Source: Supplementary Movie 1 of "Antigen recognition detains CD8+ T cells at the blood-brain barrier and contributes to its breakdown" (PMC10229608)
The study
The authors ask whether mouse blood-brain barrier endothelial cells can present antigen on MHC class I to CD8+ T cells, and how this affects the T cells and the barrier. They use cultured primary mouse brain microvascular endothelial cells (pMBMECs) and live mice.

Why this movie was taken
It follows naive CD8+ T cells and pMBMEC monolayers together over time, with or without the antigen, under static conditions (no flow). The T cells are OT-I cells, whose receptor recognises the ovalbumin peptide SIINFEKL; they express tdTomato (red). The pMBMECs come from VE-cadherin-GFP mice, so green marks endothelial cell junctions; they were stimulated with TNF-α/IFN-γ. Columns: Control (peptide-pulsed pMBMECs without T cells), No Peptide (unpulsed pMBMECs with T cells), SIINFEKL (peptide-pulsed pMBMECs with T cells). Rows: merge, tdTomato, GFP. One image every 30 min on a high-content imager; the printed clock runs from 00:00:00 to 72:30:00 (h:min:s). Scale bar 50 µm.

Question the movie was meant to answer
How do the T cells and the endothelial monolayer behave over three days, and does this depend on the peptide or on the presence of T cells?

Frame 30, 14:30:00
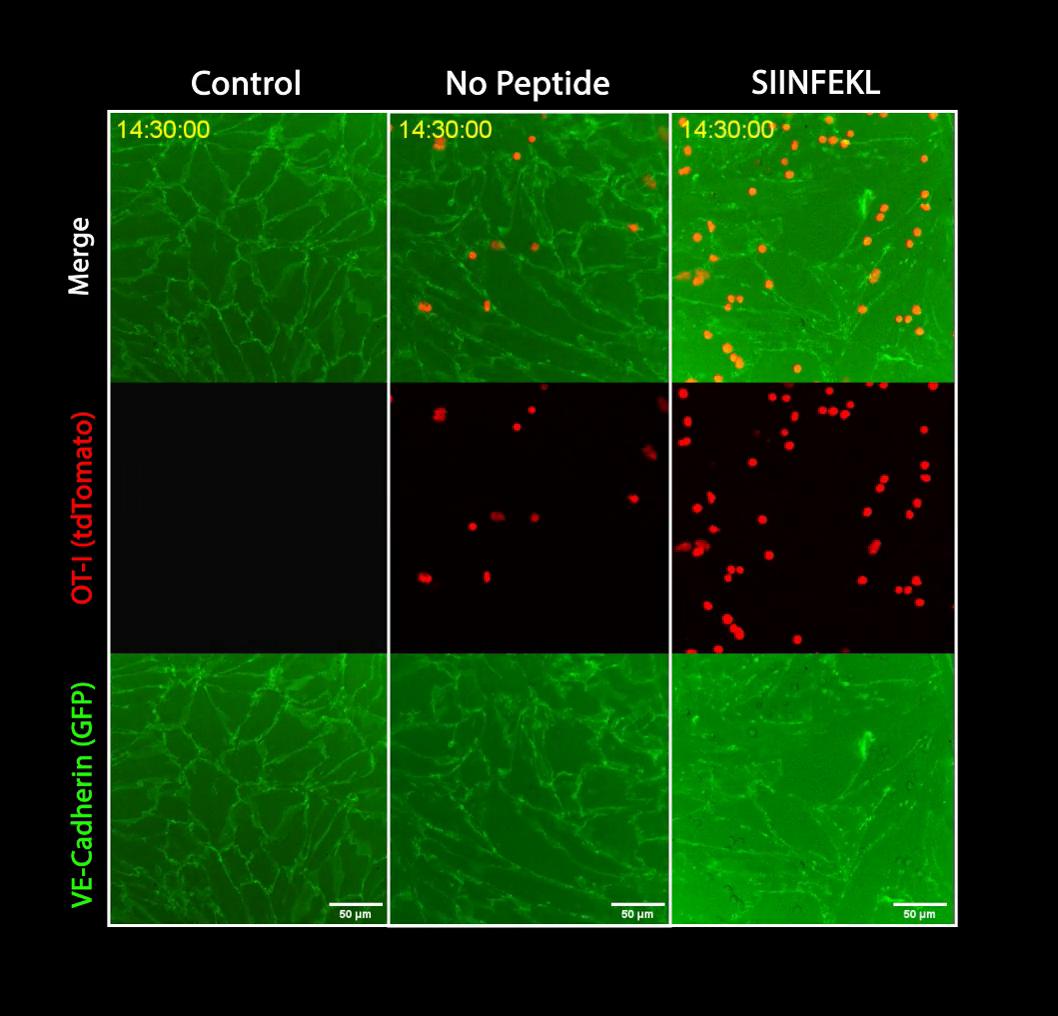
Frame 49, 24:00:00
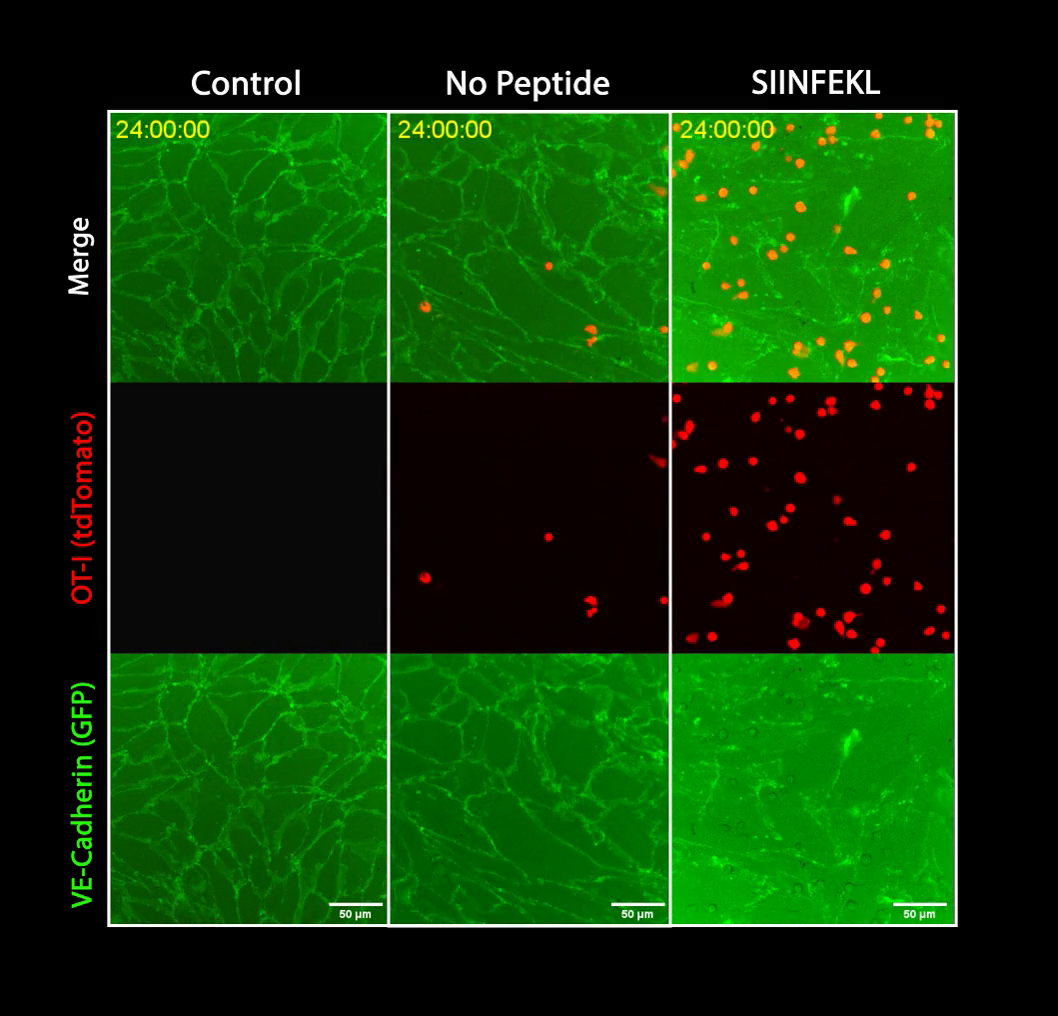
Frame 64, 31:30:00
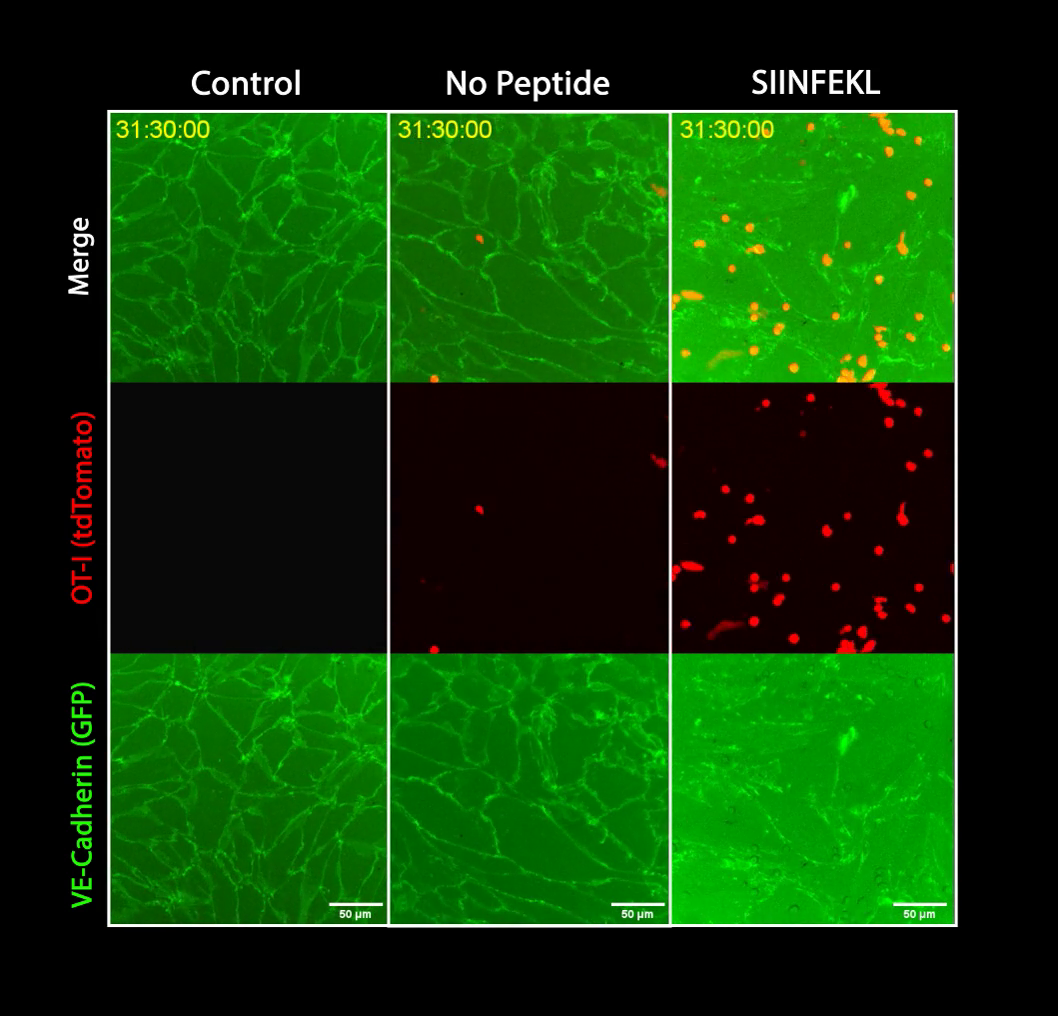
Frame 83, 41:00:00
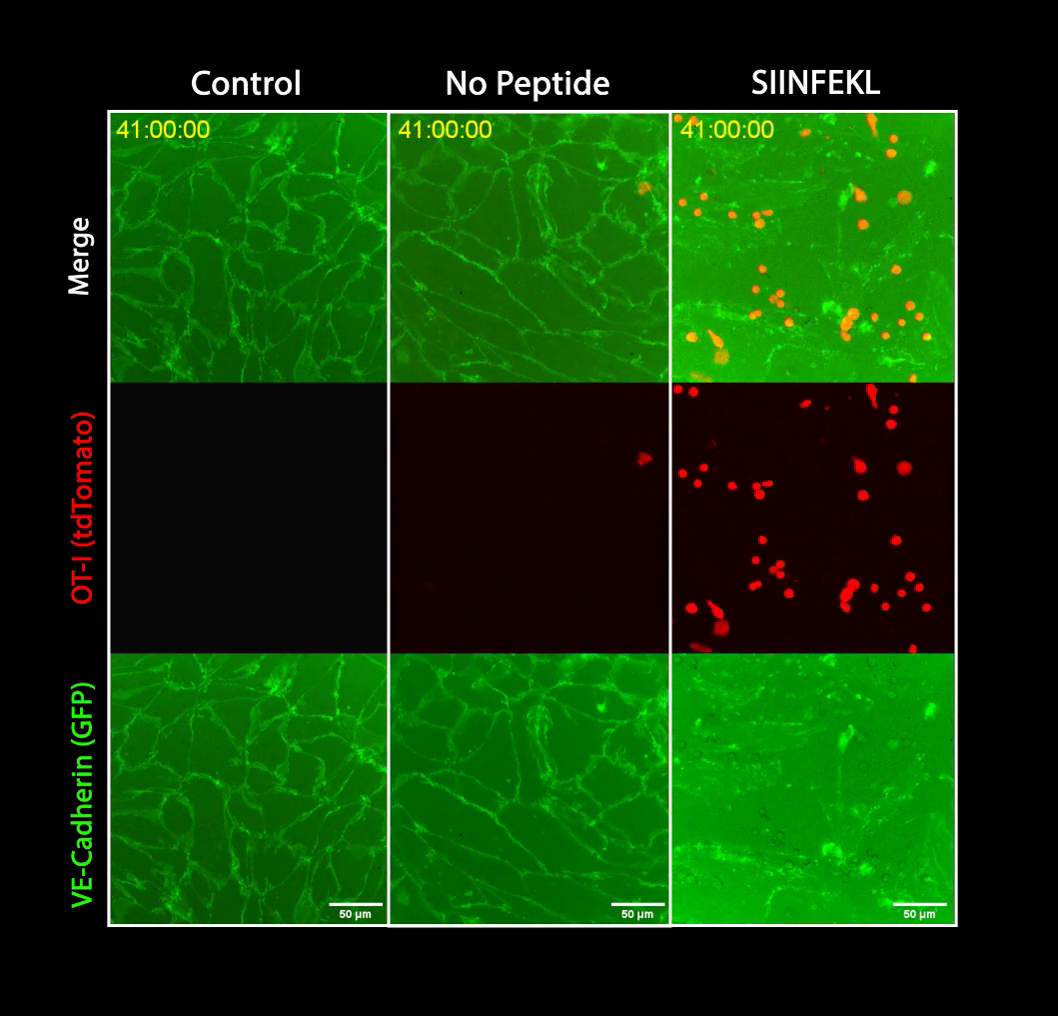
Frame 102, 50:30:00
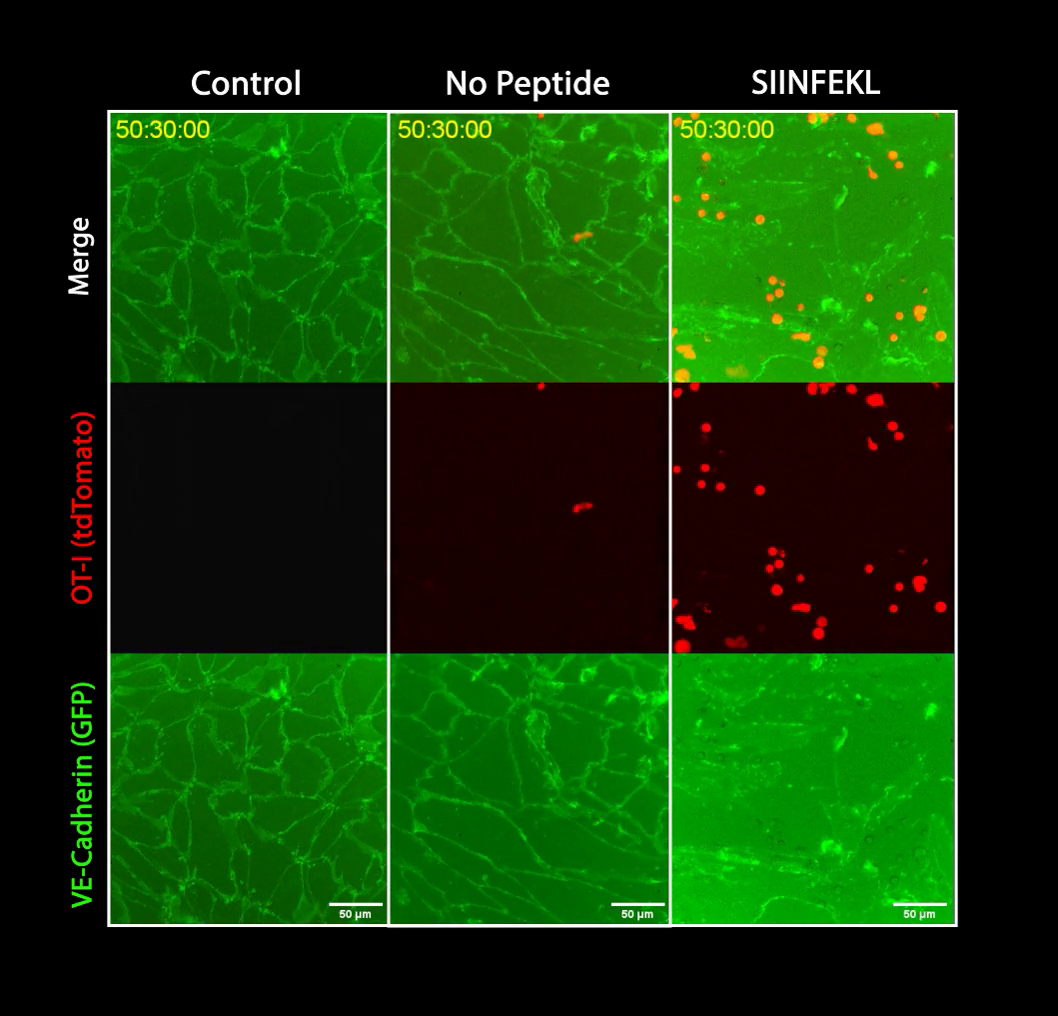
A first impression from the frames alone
OT-I cells crowd at almost the same site hours before the endothelial cell there collapses. Seen: T cells pack at this part of the lower edge at about 30:00-31:30. Several are still there in the sampled frames at 33:00 and 35:00. At 37:00 a compact VE-cadherin-GFP mass appears under a tight T-cell cluster, by my estimate within one or two cell diameters of the earlier crowd. The cluster then spreads into separate cells by 39:00-40:00. The earlier notes left open whether T cells kill the cell or are drawn to one already dying. A crowd present before any visible collapse favours T cells first. Known from other work: cytotoxic cells can recruit each other to a target, and sublethal hits can add up. Inference: slow, cumulative or cooperative killing by T cells primed on the same endothelium. The lower region was T-cell-rich in general, so coincidence remains possible.

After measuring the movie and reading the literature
T-cell crowd hours before one endothelial cell collapses
Killer T cells did crowd near the spot where one brain endothelial cell collapsed about five to seven hours later, but the crowd had thinned before the collapse and three other collapses in the same field had no comparable crowd, so this movie does not show that crowding causes the deaths.

What could not be tested comes first. The movie has no death dye, no killing-deficient T cells and only one image per 30 min. Cause of death, and even death itself, are therefore inferred.

The sequence the first reader described is in the pixels, for one event. The field does not drift. A VE-cadherin-GFP mass is first detected near the lower edge at 37:00. Within 20 um of it there were about four to six T cells from 30:00 to 32:30, around three times the surrounding band. No other patch of the lower half reached that value in frames 46-80. The crowd's centre lay 20-30 um away, at the frame edge, and its rank falls from the top 1.3% of the field to the top 7.6% of its own surroundings.

The causal reading is not supported. The crowd thinned, partly returned at 34:00-34:30, and was under two cells at 36:30; about eight cell equivalents are first seen with the mass at 37:00. A junction beside the site brightened during the crowd, lasted to 36:00 and was failing at 36:30. Fewer than 1% of control lines lose as much over those two frames. Visible damage thus precedes the dense cluster by one frame, which is suggestive only.

None of three other clear collapses, at frames 25, 67 and 71, had a comparable earlier crowd. Pooling all four, T-cell excess 7-4 h before is borderline against local surroundings (P 0.073) and is driven by the 37:00 event (0.23 without it). Excess is clearest at collapse itself (P 0.010 locally; 0.11 without the 37:00 event). Some results do not help my reading. Frame 25 had two or three T cells nearby hours before, and at 12 h it precedes granzyme B expression. Clustering rose at collapse in only two of four events. The rate at which crowds are followed by a mass, 1 of 27, equals chance.

In the authors' movie 5, one GFP cell contracts within minutes with one to three T cells touching it. The most likely account is ordinary antigen-dependent killing with late clustering on the contracting cell, in a T-cell-rich area.

The paper reports monolayer disruption, caspase staining and granzyme B dependence, and granzyme B rising between 24 and 48 h. I found no timing of crowding against collapse. Additive killing, and T cells staying with corpses, are known for other targets. One sequence on brain endothelium is all that is left as new.

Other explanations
1. Cumulative or cooperative killing helped by the early crowd. For: locally exceptional T-cell excess 4.5-7 h before, second rise at 34:00-34:30, occupancy over -3.5 to -0.5 h still in the top 4% of the field (top 11% locally), multi-hit killing known (PMC8410835), perforin already in 49% of cells at 24 h and granzyme B rising from 1% to 20% between 24 and 48 h. Against: not sustained, junction brighter meanwhile, 0 of 3 other collapses alike, and decay intervals under 50 min in the tumour study, against a 2.5-7 h gap. About 0.15.
2. T cells and target share a local cause (antigen-rich cell, chemokine, monolayer edge). For: lower edge stays T-cell-rich. Against: nothing here measures it. About 0.15.
3. The mass is a clump arriving from below the frame. For: appears within one interval near the edge and later moves about 20 um. Against: local junction lost one frame before. About 0.1.
4. Drift, bleed-through or spliced frames: rejected.
Within the favoured account, fast killing by one or two T cells between 36:00 and 37:00 is possible but was not tracked.

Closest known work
Nearest opened: PMC8410835 (passages). OT-I CTL kill by additive sublethal hits, and stay with the dead cell body ('necrophilic phase'). Same: OT-I, OVA peptide, several T cells per target, T cells at corpses. Differs: fibroblast and tumour targets, damage reporters, hit decay below 50 min. Left as new: one sequence on brain endothelium with a crowd 4.5-7 h before, cause untested.
PMC7669268 (opened, passages): CTL swarm to cognate tumouroids by CCL3/CCL4. Differs: 3D, no endothelium.
PMC10229608 (source, opened): antigen-dependent arrest and endothelial killing; no crowd-to-collapse timing found.
PMC4457820 (not opened; abstract opening): CD8+ T cells kill cross-presenting brain endothelial cells.
PMC7793284 (not opened; abstract opening): death probability rises with number of CTL contacts.

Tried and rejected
Drift, duplicate frames and bleed-through: rejected. The GFP-mass detector finds the masses visible by eye at f25, f67, f71 and f75 (its positive control), but also junction knots in the control and no-peptide columns, so masses were not compared between columns. A small object at f36 was left out as not clearly a cell; its earlier T-cell occupancy was near zero. I dropped my first argument that most crowds are not followed by a collapse: 1 of 27 equals chance. I also narrowed 'crowd-free' for the other three, because f25 had 2-3 T cells nearby. Peak counts merge touching cells, so area was used. Single-cell dwell time was not measured: 30 min steps are too long. A check failed for memory; a check was an empty test.

